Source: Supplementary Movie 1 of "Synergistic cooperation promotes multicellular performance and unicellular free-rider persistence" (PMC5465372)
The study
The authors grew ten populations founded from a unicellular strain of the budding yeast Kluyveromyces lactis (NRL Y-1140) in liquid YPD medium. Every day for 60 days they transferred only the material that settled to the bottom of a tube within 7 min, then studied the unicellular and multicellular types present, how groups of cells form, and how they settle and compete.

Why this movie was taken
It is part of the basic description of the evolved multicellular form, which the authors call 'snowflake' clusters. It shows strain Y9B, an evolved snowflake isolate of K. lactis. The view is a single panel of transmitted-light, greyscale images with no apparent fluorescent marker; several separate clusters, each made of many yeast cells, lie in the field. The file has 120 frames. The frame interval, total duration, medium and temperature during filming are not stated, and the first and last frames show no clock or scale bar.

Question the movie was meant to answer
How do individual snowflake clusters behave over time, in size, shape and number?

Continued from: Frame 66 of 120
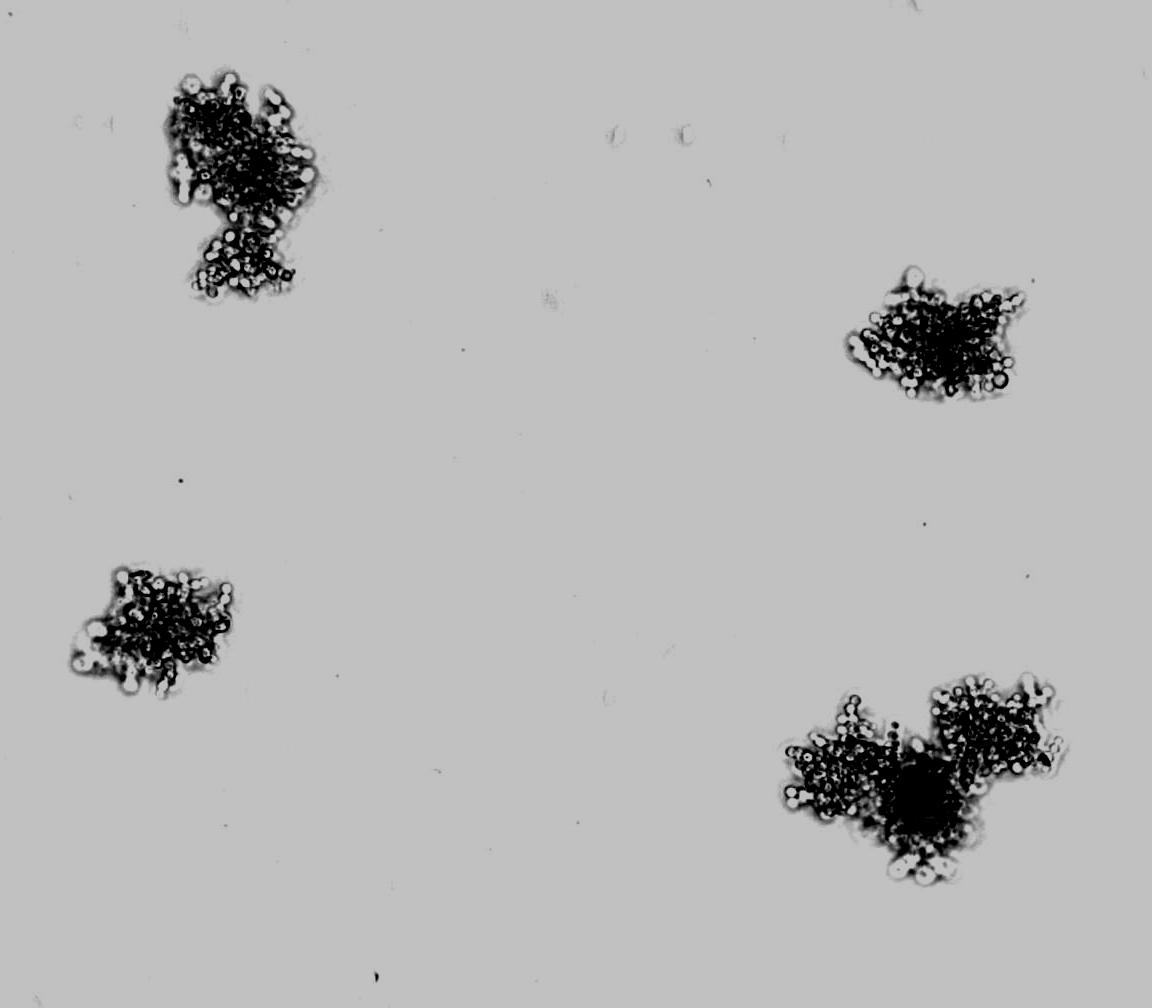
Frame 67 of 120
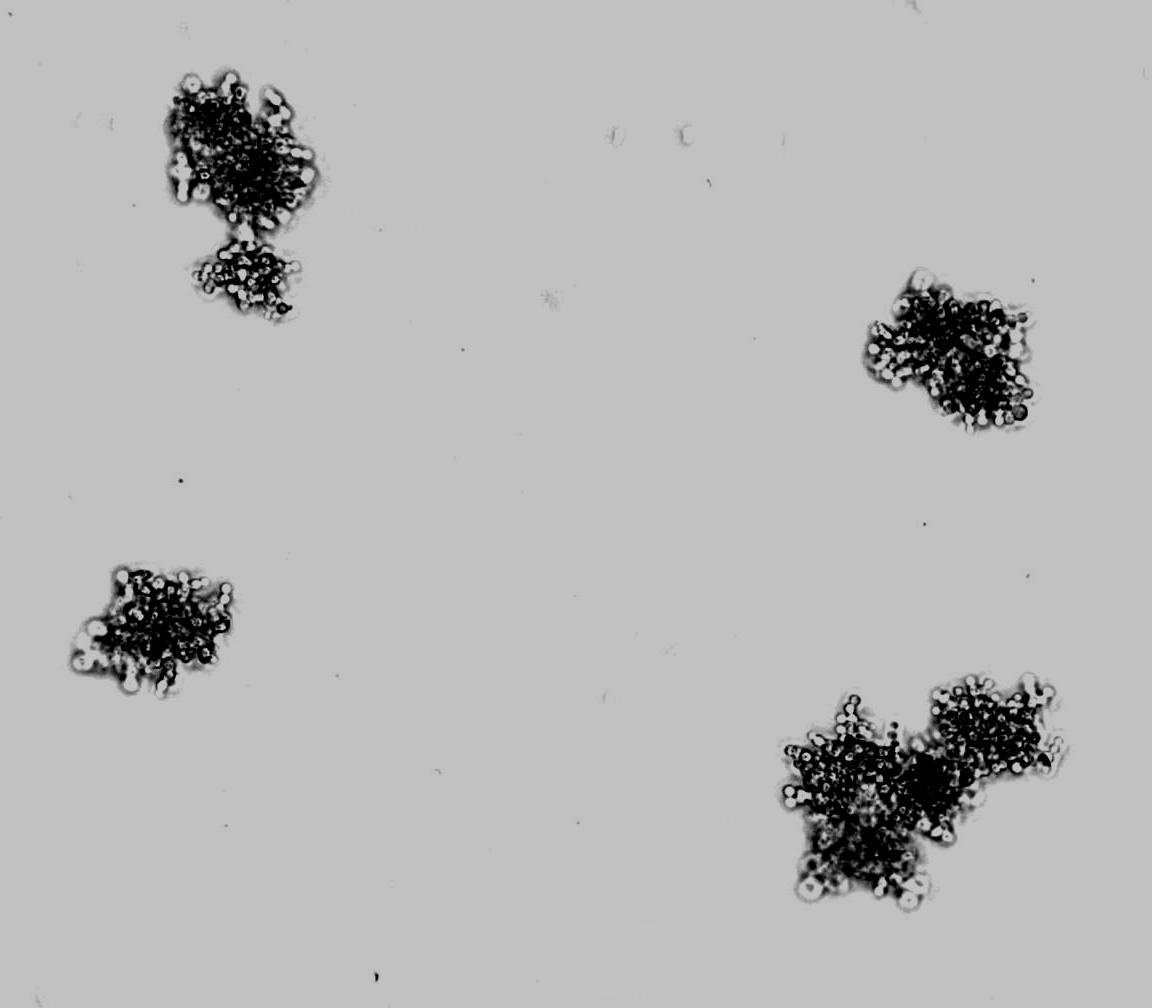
Two more clusters have probably fractured within this single frame step. In the largest, a many-celled group moves out from the dense core to its lower left, and the core becomes smaller and less opaque while the left and right lobes hold position. The core's darkness was therefore partly stacked branches, and the group, blurred as if at another height, probably toppled sideways when a strained junction failed. In the upper-right cluster, a lower-right group swings outward as the rest shifts right, turning a compact mass into two lobes. Both expansions are too abrupt for budding, so they expose existing cells, though pivoting on intact junctions remains possible.

The upper-left cluster's lower group also slips outward, leaving a bridge only a few cells wide. Such synchrony slightly weakens the purely local explanation: a small disturbance may have tipped strained clusters, although the lower-left cluster stays still. No propagule is clearly free yet.

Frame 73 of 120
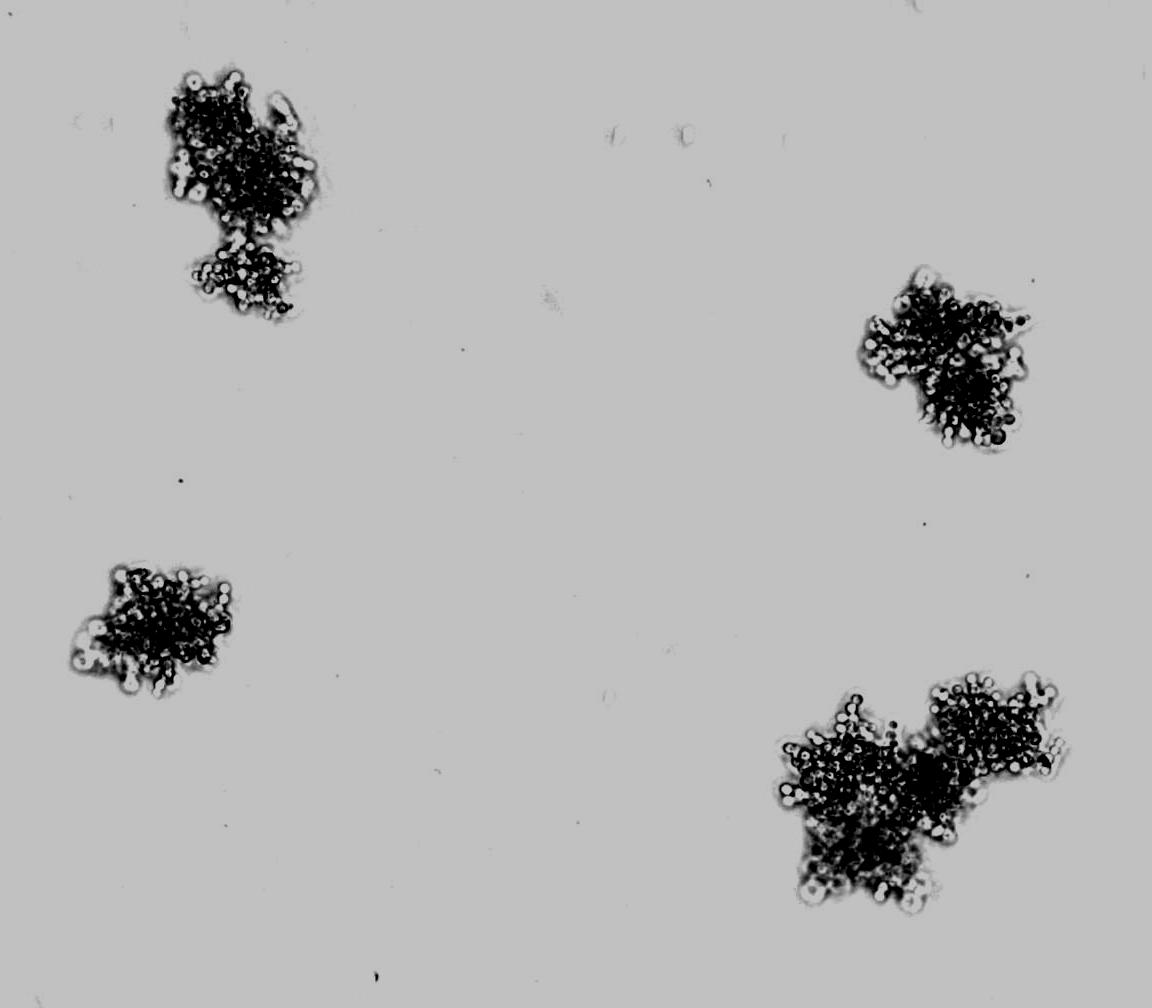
The upper-right cluster is probably finishing the rupture that began a frame earlier. In the first step of this interval its lower-right group swings clockwise and downward as a unit, making the notch between it and the left branches deeper and opening a gap on the right flank below the upper arm. It then nearly stops, with only slight creep. A jump followed by arrest fits stored strain being released until the branches reach a new balance, perhaps held by surviving mother-daughter junctions or by jammed neighbouring cells; budding would move cells more gradually.

The other three clusters hold almost still during that jump, so this second step favours local strain release over a shared disturbance, though it does not explain the earlier synchrony. The largest cluster keeps its three lobes and darkens slightly in the lower one, consistent with retained buds or settling into focus. Late in the interval the upper-left cluster's middle mass turns clockwise by about half a cell width in one step, while the lower group stays put. The narrow bridge between them therefore flexes like a hinge without letting go, so a few junctions may still tether the group. No propagule has been released.

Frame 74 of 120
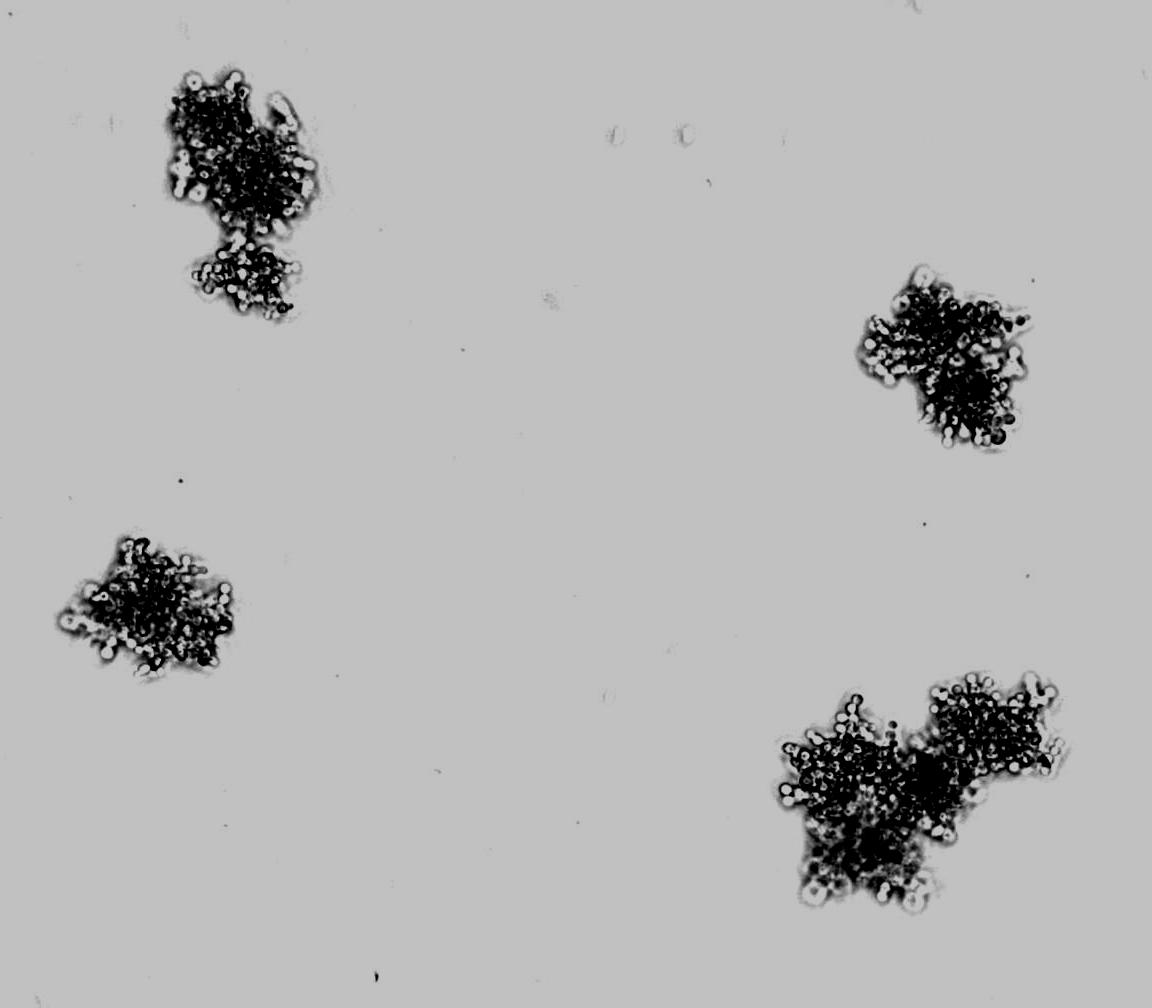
The lower-left cluster, which until now had made only small shifts of about half a cell width, has probably broken internally as well. In a single frame step its left and upper branches swing clockwise as a group by more than a cell width: the left tip rises and moves outward, the top arm rises, and the lower-left branches lift. The right flank holds still, including a pair of cells at its edge, so the whole cluster has not rolled or drifted; one part has moved against another. Retained buds had been filling this core for many frames, so strain probably built up until a buried mother-daughter junction failed. Branches slipping past each other on intact junctions remains possible.

Unlike the earlier ruptures, no waist forms, and the two parts still overlap broadly. The wider outline again exposes existing cells rather than new ones. The other three clusters barely move, favouring local strain release. All four have now rearranged abruptly, but none has released a propagule.

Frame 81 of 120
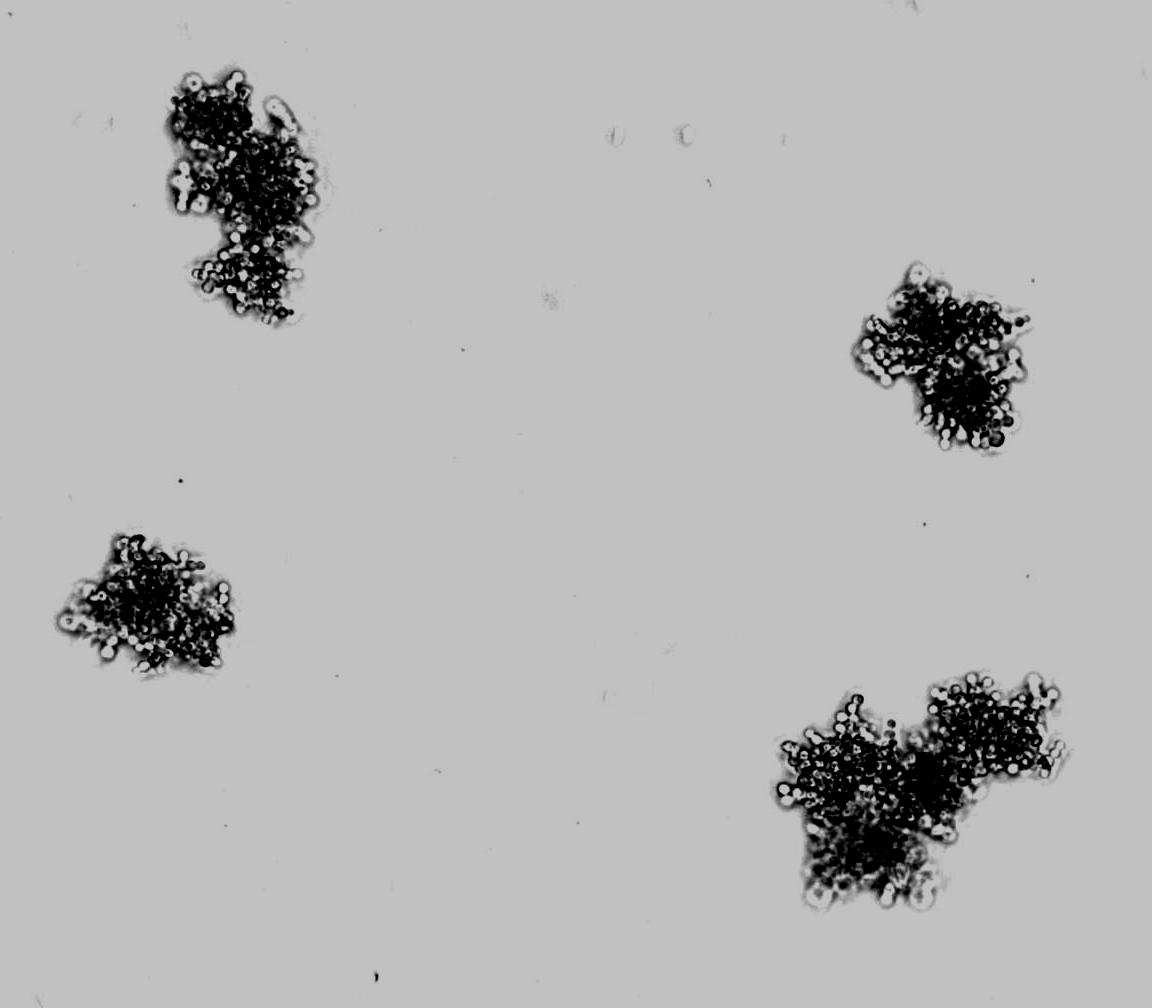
The upper-left cluster has probably ruptured again, and this time its middle section shifts toward the lower group. After several nearly still frames, the middle mass and the cells on the left flank drop together in one step, filling in around the narrow bridge while the lower group barely moves. A frame later a gap opens beneath the upper-left lobe, which stays in place. This sequence suggests the middle mass pulled away from the upper lobe as a strained junction gave way, or swung on intact ones; budding is too slow to widen the bridge so suddenly. The wider bridge need not be stronger: its cells may only be touching or overlapping, so the earlier thin neck was not a reliable sign of imminent release.

The lower-left cluster makes one last small shift at the start, as if settling after its break, and then keeps its new arrangement. The other two only creep. The largest cluster's lower lobe spreads slightly at its outer edge, consistent with slow growth between ruptures. No propagule is free, so internal breakage is still outpacing separation.

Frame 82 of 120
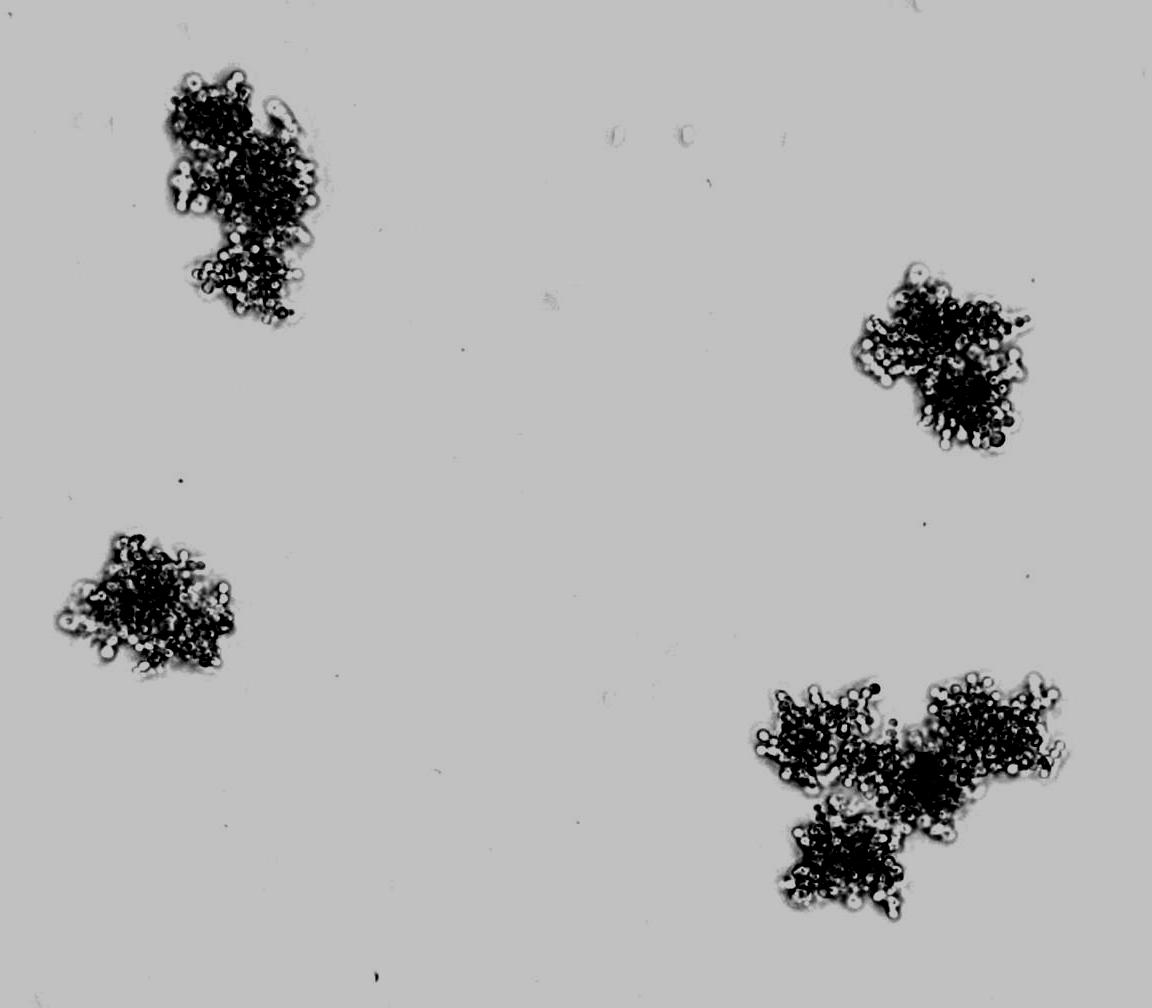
The largest cluster has probably ruptured again, this time along the boundary between its left and lower lobes. In one step the left lobe turns clockwise and moves up and outward, while the lower lobe shifts down and to the left, opening a cleft where they had overlapped. The core, the right lobe and the other three clusters hold still, so a current is unlikely; stored growth strain released by a failing mother-daughter junction fits better, though branches could still have slipped or pivoted on intact ones.

The lower lobe also goes from blurred to sharp while its neighbours' focus is unchanged. It had probably been propped at another height against the left lobe and has now dropped toward the surface, so its earlier darkening was not full settling.

Four many-celled units, including the core, are now distinguishable. The left lobe still meets a short bridge of cells beside the core, and the lower lobe touches the core at its upper right corner, so neither is clearly free.

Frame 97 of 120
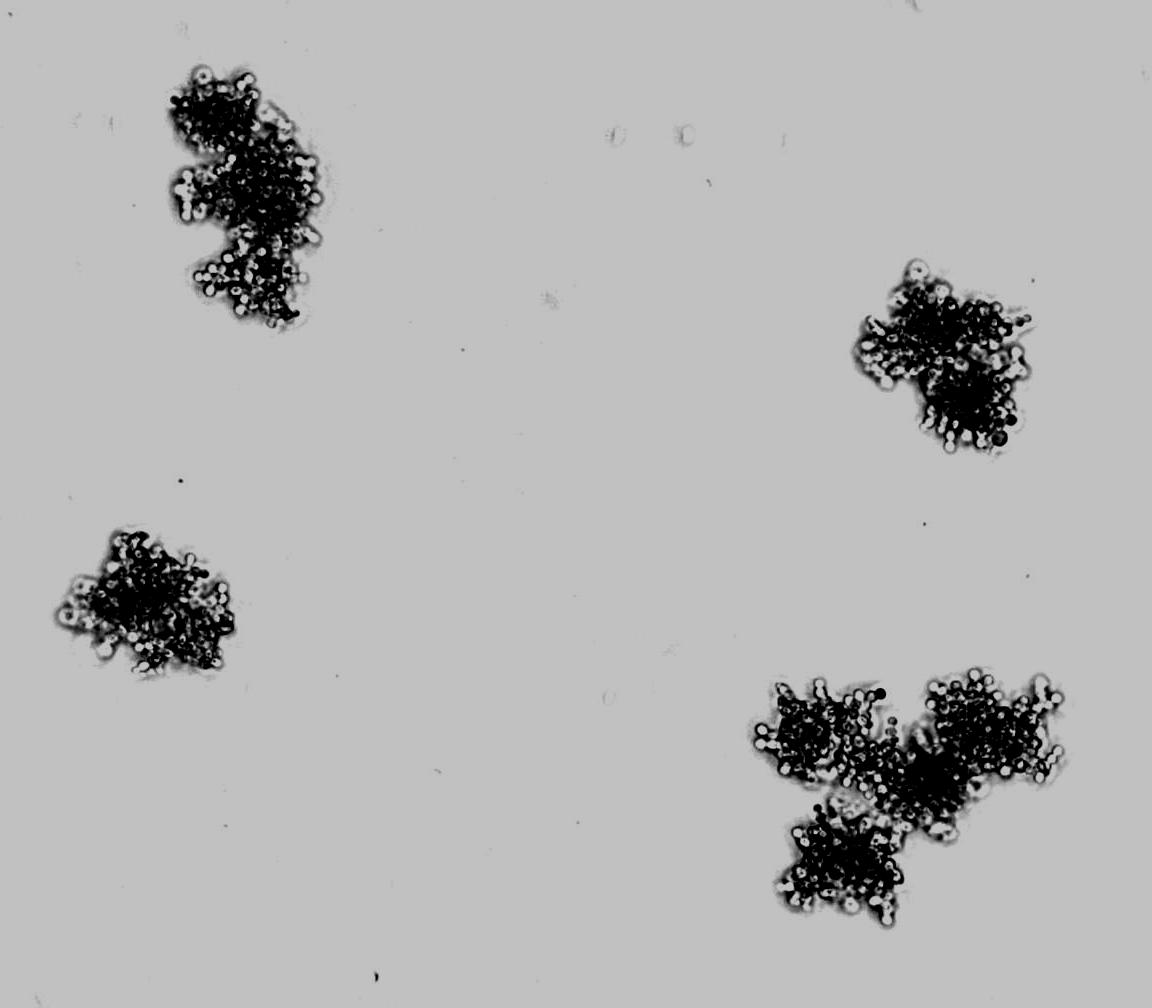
All four clusters are probably in a slow phase, adding few retained buds and rebuilding strain. The summed outline gains only about 3% over these 15 frames, roughly a third or less of the rate between jumps early in the movie. Division may have slowed, or new cells may be stacking in depth, as the darkening centres of the lower-left cluster and the upper-right cluster's lower lobe suggest. The recent failures may also have relieved the most loaded junctions, because no lobe breaks out here.

The one clear movement is in the upper-left cluster, which shifts in a single step of up to half a cell width about a third of the way through. Its top lobe turns clockwise, narrowing the cleft beside the arm on its right, while the middle mass and lower group slide the same way. Because nearly the whole cluster moves, it probably slipped on the surface or pivoted on intact junctions rather than fracturing; otherwise it only creeps. In the largest cluster, the lower lobe's outer edge and bottom tip move slightly outward, and cells make the bridge to the left lobe look more continuous. None of the lobes drifts away, which favours surviving junctions or adhering branches, though still medium would also leave broken pieces in place. No propagule is free.

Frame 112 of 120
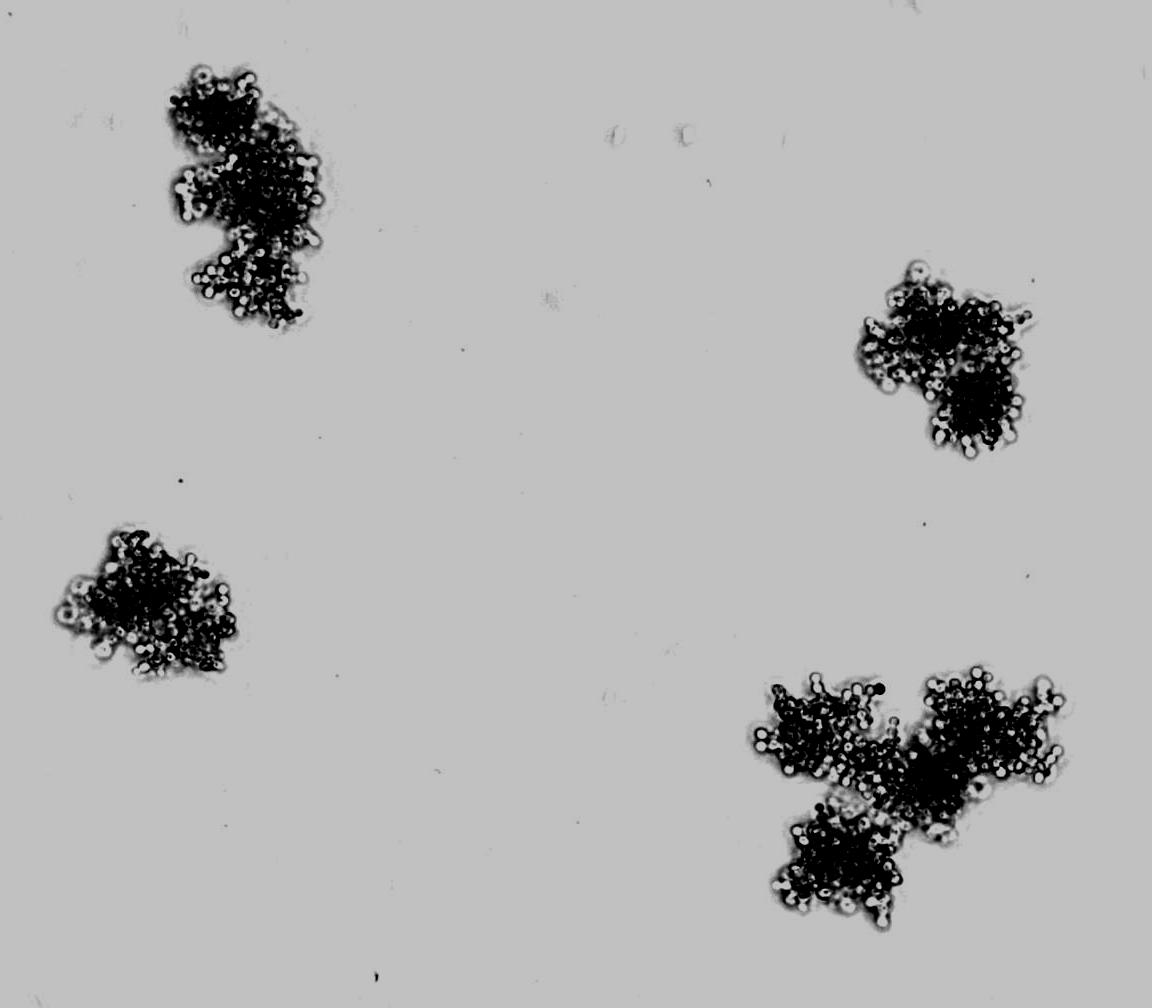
The upper-right cluster's lower lobe has probably rolled on a weakening attachment, ending the quiet phase there alone. It moves in two quick steps, one early and one about two-thirds through, each followed by near stillness. First its left side pulls in and its lower fringe of cells rearranges. Then its ragged, poorly focused right edge becomes a compact, rounded border of sharp cells, and the notch beside the left branches widens. The upper branches hold nearly still, so the lobe is turning against its parent, partly in depth. Growth strain may have broken one supporting junction and then shifted load to another, although pivoting on intact junctions would look similar.

The lobe becomes narrower and more opaque without an obvious gain in cells, so orientation can darken it; its earlier darkening is therefore weaker evidence for newly stacked buds. The other three clusters only creep, favouring a local cause. The lobe still touches its parent and no propagule is free.

